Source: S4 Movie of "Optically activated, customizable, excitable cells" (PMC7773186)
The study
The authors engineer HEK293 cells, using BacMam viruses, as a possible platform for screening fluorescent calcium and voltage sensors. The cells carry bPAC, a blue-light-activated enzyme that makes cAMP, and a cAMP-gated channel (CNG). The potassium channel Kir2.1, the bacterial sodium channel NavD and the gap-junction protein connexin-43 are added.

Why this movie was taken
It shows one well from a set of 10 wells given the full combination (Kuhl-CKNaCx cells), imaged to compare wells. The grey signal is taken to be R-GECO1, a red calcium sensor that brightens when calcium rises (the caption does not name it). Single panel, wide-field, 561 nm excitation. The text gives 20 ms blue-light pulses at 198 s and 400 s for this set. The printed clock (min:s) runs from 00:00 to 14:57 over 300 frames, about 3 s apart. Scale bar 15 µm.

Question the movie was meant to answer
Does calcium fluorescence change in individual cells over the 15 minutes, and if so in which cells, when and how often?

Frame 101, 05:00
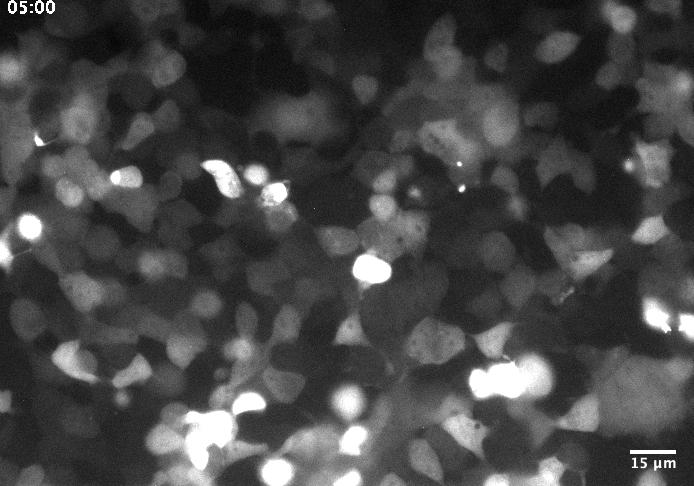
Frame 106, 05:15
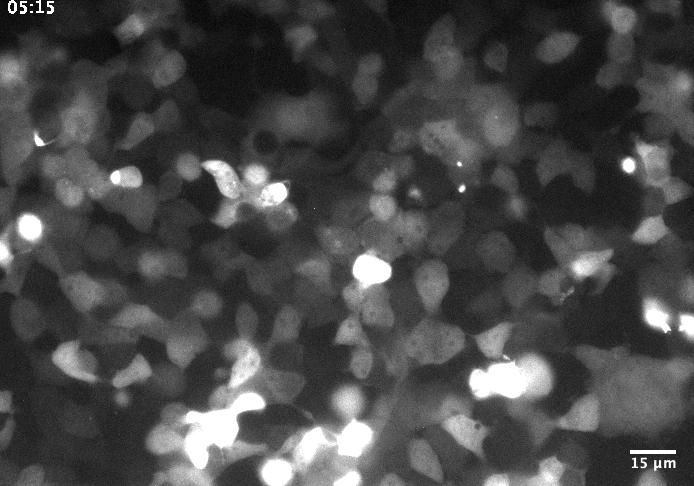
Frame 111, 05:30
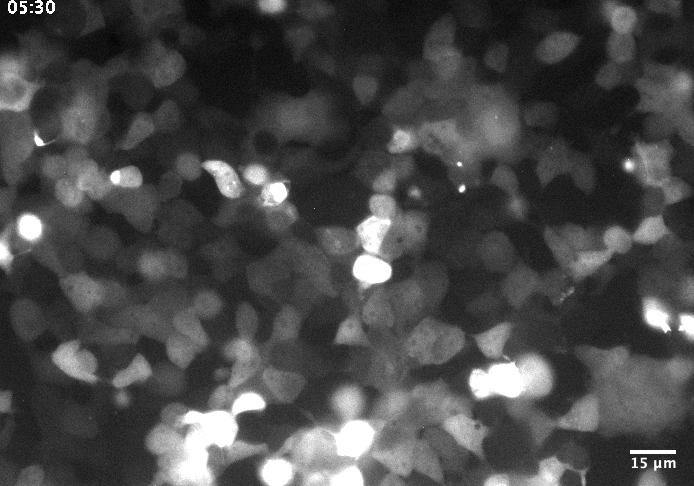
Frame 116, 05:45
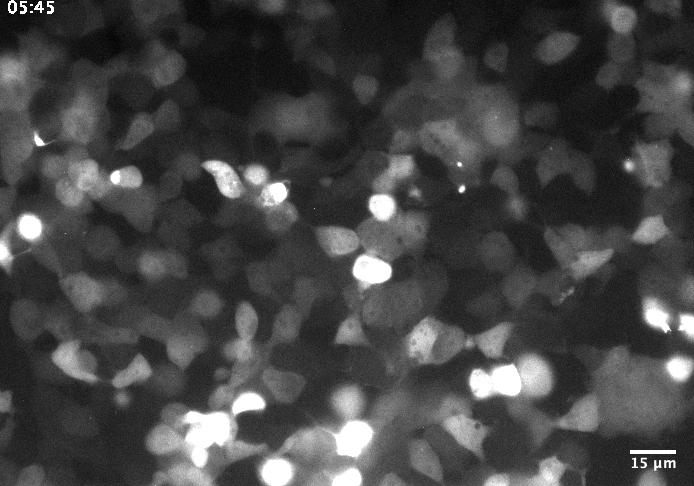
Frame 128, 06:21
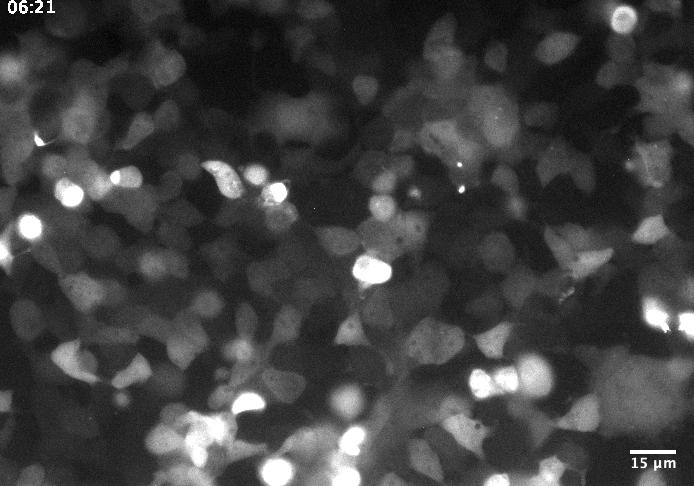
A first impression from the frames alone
The sheet answers the first flash but not the second. Two whole-field brightenings of similar size (about 9% in the notes) are followed by very different calcium responses: about a quarter of measurable area against about 3%. Local firing before and after the second flash shows that cells can still raise calcium. The lost step is therefore probably in the light-to-entry path or its synchrony, for example faster cAMP breakdown, bPAC state or CNG regulation, and not a general inability to fire. Store state remains possible.

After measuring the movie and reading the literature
Cells answer one light pulse, barely the next
In three movies of engineered human kidney cells, a first pulse of blue light is followed by a burst of calcium signals across the sheet, while a second pulse of similar measured brightness two to three minutes later is followed by little or nothing; which step is lost was not tested.

First the limits: no test here identifies the cause. cAMP was not imaged with calcium in these wells, no drug was used, and there is no no-bPAC movie.

What is seen. Two one-frame brightenings, at frames 101 and 201, have nearly the same size and pattern. After the first, 23% of measurable area brightens by more than a quarter within 20 frames; after the second 4% does, which is ordinary background. The clock is very probably wrong: at 2 s per frame the flashes fall at 200 and 400 s, where the text and the 600 s axes place the pulses. The gap is then about 200 s.

The drop occurs in 3 of 3 movies with two flashes: 27% to 4% in S2 (CNG) and 60% to 6% in S3 (HCN2), with second flashes no dimmer. It is not always complete. In S2 and S3 the second value is about twice background, and in all three movies first-burst sites rise again three to four times as often as other sites, though still under 10%. In the main movie burst sites later fire spontaneously about as often as others, so they are not exhausted; S2 and S3 say little on this.

What the authors plot. By eye, S10C has a clear first cluster in about 6 of 10 wells and a strong second in 1; S7C has 10 of 11 and a prompt second in 1. The text does not state this.

What is inferred. The reader favoured cAMP breakdown, bPAC state or CNG regulation. Against them, cAMP rises again at 120 s in bPAC-only cells, PACmn-CNG currents repeat in neurons, and the loss is shared by HCN2 cells. Channel need is mixed: 2 of 2 CNG-free S7C wells burst, but 0 of 2 HCN-free S8C wells burst sharply, and one clusters at pulse two. With 500 s between pulses 2 of 4 wells cluster twice, the second smaller. A refractory step beyond cAMP production fits best, at about 45%; cAMP or PKA still high from pulse one is a fair rival. In HEK293 cells cAMP sensitises a discrete IP3-sensitive store, but only with an agonist present.

Loss of response on repeat stimulation is a familiar kind. What remains is the measured loss in this platform and an open question about its step. The decisive test is paired pulses 100-600 s apart in channel-free and no-bPAC wells, with cAMP imaged together with calcium.

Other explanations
1. cAMP or PKA still high from pulse 1, so pulse 2 adds little: about 20%. For: cAMP still above baseline at 120 s in Fig 1C; the text warns of sensor saturation when much blue light is given in a short time; 2 of 4 wells cluster again at 500 s. Against: Fig 1C still shows a further rise. Not tested here.
2. Faster cAMP breakdown or bPAC fatigue (the reader's lead): about 15%. For: cAMP not measured in these wells. Against: Fig 1C; bPAC-family currents repeat, both in other cells.
3. CNG regulation (reader's lead): about 7%. For: 0 of 2 HCN-free wells have a sharp first burst, so a channel may matter. Against: same loss in HCN2 cells, burst in 2 of 2 CNG-free S7C wells.
4. Less blue light at pulse 2: about 4%. Against: flash brightness equal or greater in 3 of 3 movies. Flash brightness is a proxy; camera-shutter overlap is unknown.
5. Light response without bPAC: about 6%. Two no-bPAC Kuhl-CK traces lack a burst but have small bumps near 0.2% after both pulses, and those cells lack NavD and Cx-43.
6. R-GECO1 photoactivation or focus: about 3%. Photoactivation is acknowledged in Methods. Against: one-frame flash, varied latencies, near-zero residue after flash 2; the 2.0% residue after flash 1 in the main movie could include some.

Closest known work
PMC7773186 (source, opened) is nearest: it plots the one-sided burst without stating it. Left as new: naming it, measuring it in 3 movies against flash brightness and background, the clock correction.
PMC8522238 (opened at matching passages): PACmn + mCNG currents reversible and repeatable at 100 s intervals in neurons. Same kind of cascade; current and not calcium, and no loss.
PMC5276804 (opened at matching passages): in HEK293 cells PTH, through cAMP, raises calcium only together with another agonist, from a discrete IP3-sensitive store. Same cell type and a possible route; repeated cAMP pulses not seen in the passages read. Its need for an agonist, and that store's steady response after store emptying, count against a simple store-depletion version.
PMC5979391 (abstract only): high ATP desensitises P2Y2 and P2X4 receptors in lung cells.
PMC6176052, PMC5571193, PMC3586699 (abstracts only): related tools; none mentions this loss in its abstract.

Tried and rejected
Looked for flashes at clock 198 s and 400 s: none; resolved by 2 s per frame. Unequal light by flash slope and map: equal. Photoactivation by residue: near zero after flash 2, 2.0% after flash 1. Permanent silencing of burst sites: rejected in the main movie; in S2 and S3 few sites of either kind fire between flashes (2.4 vs 1.3%, 3.7 vs 1.7%), so excitability there is little tested. Burst-site fluorescence at flash 2 in S2 and S3 is still a few per cent above other sites, so incomplete calcium recovery there is not excluded. One travelling front by latency maps: latencies agree only within a few grid blocks, so local clusters. Digitising the dot plots: files are not in the sandbox, so wells were judged by eye. The large late patch at lower left after flash 2 rises about 20 frames later. Dropped from the first version: a general claim of channel independence, and the CNG-dose argument.

